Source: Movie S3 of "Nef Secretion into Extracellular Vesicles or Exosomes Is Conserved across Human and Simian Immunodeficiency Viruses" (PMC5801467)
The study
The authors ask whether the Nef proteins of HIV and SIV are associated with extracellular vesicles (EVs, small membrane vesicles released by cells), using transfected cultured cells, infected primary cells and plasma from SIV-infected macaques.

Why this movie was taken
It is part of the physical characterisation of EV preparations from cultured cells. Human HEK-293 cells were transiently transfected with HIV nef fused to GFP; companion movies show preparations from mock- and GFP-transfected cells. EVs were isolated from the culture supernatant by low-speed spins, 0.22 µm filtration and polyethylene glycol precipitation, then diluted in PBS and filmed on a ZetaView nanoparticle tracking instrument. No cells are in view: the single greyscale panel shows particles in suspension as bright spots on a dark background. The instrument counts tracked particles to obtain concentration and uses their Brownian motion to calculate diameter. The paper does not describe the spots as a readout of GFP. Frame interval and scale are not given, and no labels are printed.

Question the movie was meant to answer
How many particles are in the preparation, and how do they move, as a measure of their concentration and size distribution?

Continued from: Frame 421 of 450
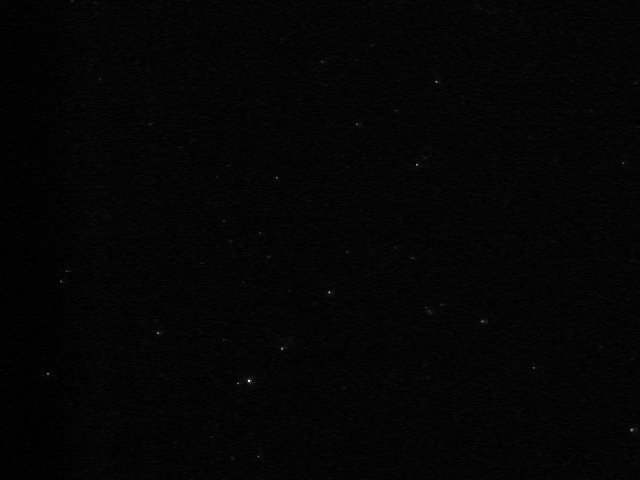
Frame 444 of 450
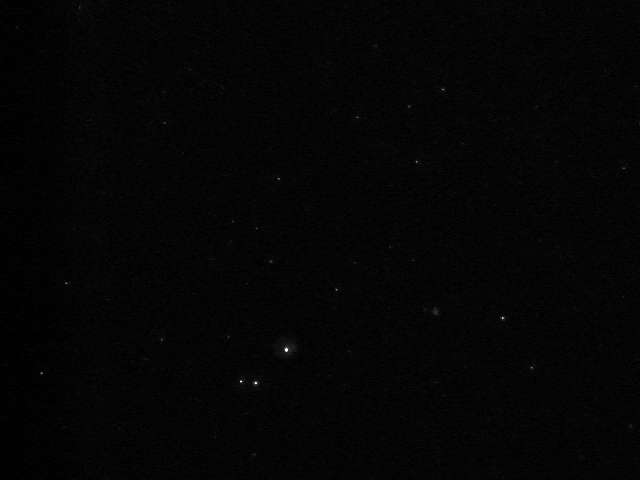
Brownian motion continues to separate neighbours within the rightward flow. The sharp right-hand particle advances most, almost three times as far as the central one, while the lower-right particle barely moves and the far-left one slips backward. Vertical steps go both ways. The average lead of the upper half is small here, so diffusion dominates these differences. The right-hand particle also wanders much more than most long-lived ones, as a smaller, faster-diffusing particle would, despite its brightness.

The faint neighbour beside the haloed particle's lower-left companion brightens steadily, probably entering focus, as their gap widens by about a quarter. That weakens the attachment I considered at frame 421 and favours a passing encounter.

The haloed particle flares about six times, ending with a broad halo, again almost in place. The central particle meanwhile fades, so tumbling still fits better than changing illumination. The blurred particle right of centre also fluctuates.

Steps remain continuous, and with breaks at frames 91, 181, 271 and 361, five blocks of 90 would fill this 450-frame movie. The suspension stays sparse, without visible clumping.

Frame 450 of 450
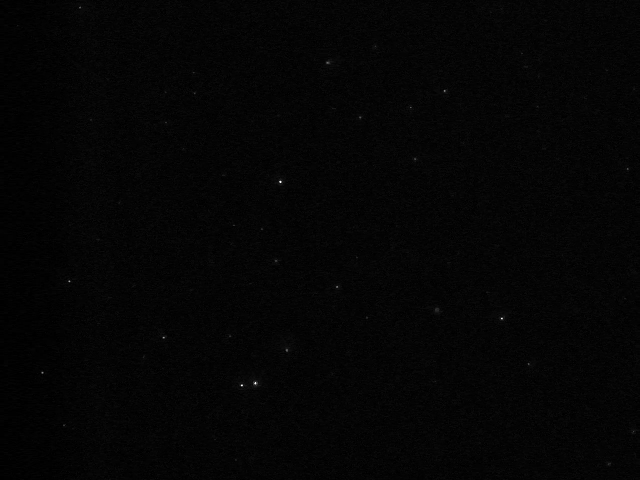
Brownian motion continues to set individual paths within weak rightward flow. Several particles left of centre advance, but the sharp right-hand one, which had just travelled farthest, now barely moves, and the lower-right one backs left and climbs. Such a quick reversal shows how much of one particle's step is diffusion; the slower gradient, with the upper half carried further on average, emerges only over many particles and does not set such rankings.

A halo-forming particle near the top, probably the earlier flarer there, flashes on within one frame, vanishes, flares twice more, is almost lost and returns faintly, all nearly in place. The one below centre collapses, then partly recovers as the top one disappears. Full reversals with so little sideways movement fit tumbling irregular particles better than depth exchange. A particle left of the upper centre instead brightens and stays bright, probably in focus.

The lower-left pair's gap stops widening, but one member sinks while the other holds level, so attachment remains unsupported. The movie ends with a sparse, dispersed suspension; it cannot show which particles are EVs or carry Nef-GFP.

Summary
HEK-293 cells shed vesicles into their medium; this movie shows the filtered, PEG-precipitated particles after dilution in PBS. They behave passively: water molecules jostle each one independently while slow fluid flow carries many together. Rightward flow never stops: it keeps a similar average speed throughout, slackening by about a third between roughly frames 330 and 395. It is sheared, about three times faster near the top of the field than near the bottom. Brownian motion separates neighbours throughout, as at frames 91 and 121. Particles brighten and fade, probably by moving through the focal plane, so the sample in view keeps renewing.

A few particles flare and collapse almost in place. The main one follows one continuous path from frame 1 to 450 and flares more than 80 times, mostly for one or two frames; an upper one flares in bouts separated by long dark phases and is probably one particle too. Abrupt breaks at frames 91, 181, 271 and 361 show five blocks of 90 frames. The suspension stays sparse, without visible clumping.

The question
The movie answers partly. About 30 particles stand clearly above background at a time, and about 60 if faint ones that can be followed for ten frames are included; fewer than ten are bright. This is a visible count, not a concentration: that needs the observed volume and dilution, and flicker, depth exchange and detection threshold alter it. Motion is clear: unequal, independent steps superimposed on shared flow (frames 34, 91, 121 and 450), as diffusion-based sizing requires. Mobility varies several-fold between particles, and brighter ones are on average modestly slower, as a mixed size population would give. I cannot derive diameters without scale, frame interval, temperature and viscosity; the four breaks must be excluded, and the sheared drift needs more than one average correction. Nothing here identifies EVs or Nef-GFP.

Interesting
First, the two main flarers are uncorrelated in brightness and diffuse about four to seven times more slowly than the typical long-lived particle, so they are probably several times larger. They could be irregular aggregates, perhaps formed during precipitation, or clustered vesicles. I am moderately confident of tumbling and unsure of composition. Flashing particles also occur in the companion mock and GFP movies, so flaring is not peculiar to Nef. Electron microscopy, polarised-scattering measurements and comparison with EVs isolated without PEG would test this.

Second, a blurred particle right of centre persists from frame 1 to 450, fluctuating while drifting, and is about as slow to diffuse as the flarers. It is therefore probably large and outside focus, perhaps a loose protein–vesicle assembly; its composition is a guess. Refocusing through depth, then detergent or protease treatment, could test this.

Third, close neighbours meet without visible lasting union: a pair parts by frame 121, while another, almost touching at frame 270, appears apart only after the break. This suggests that these particles do not readily stick in PBS, with low confidence because depth is unseen and encounters are few. The companion movies show little net drift, so the flow here probably reflects how this sample was loaded or heated. Repeated measurements over hours and at higher concentration, alongside mock and GFP preparations, would test stability and any Nef-related effect.

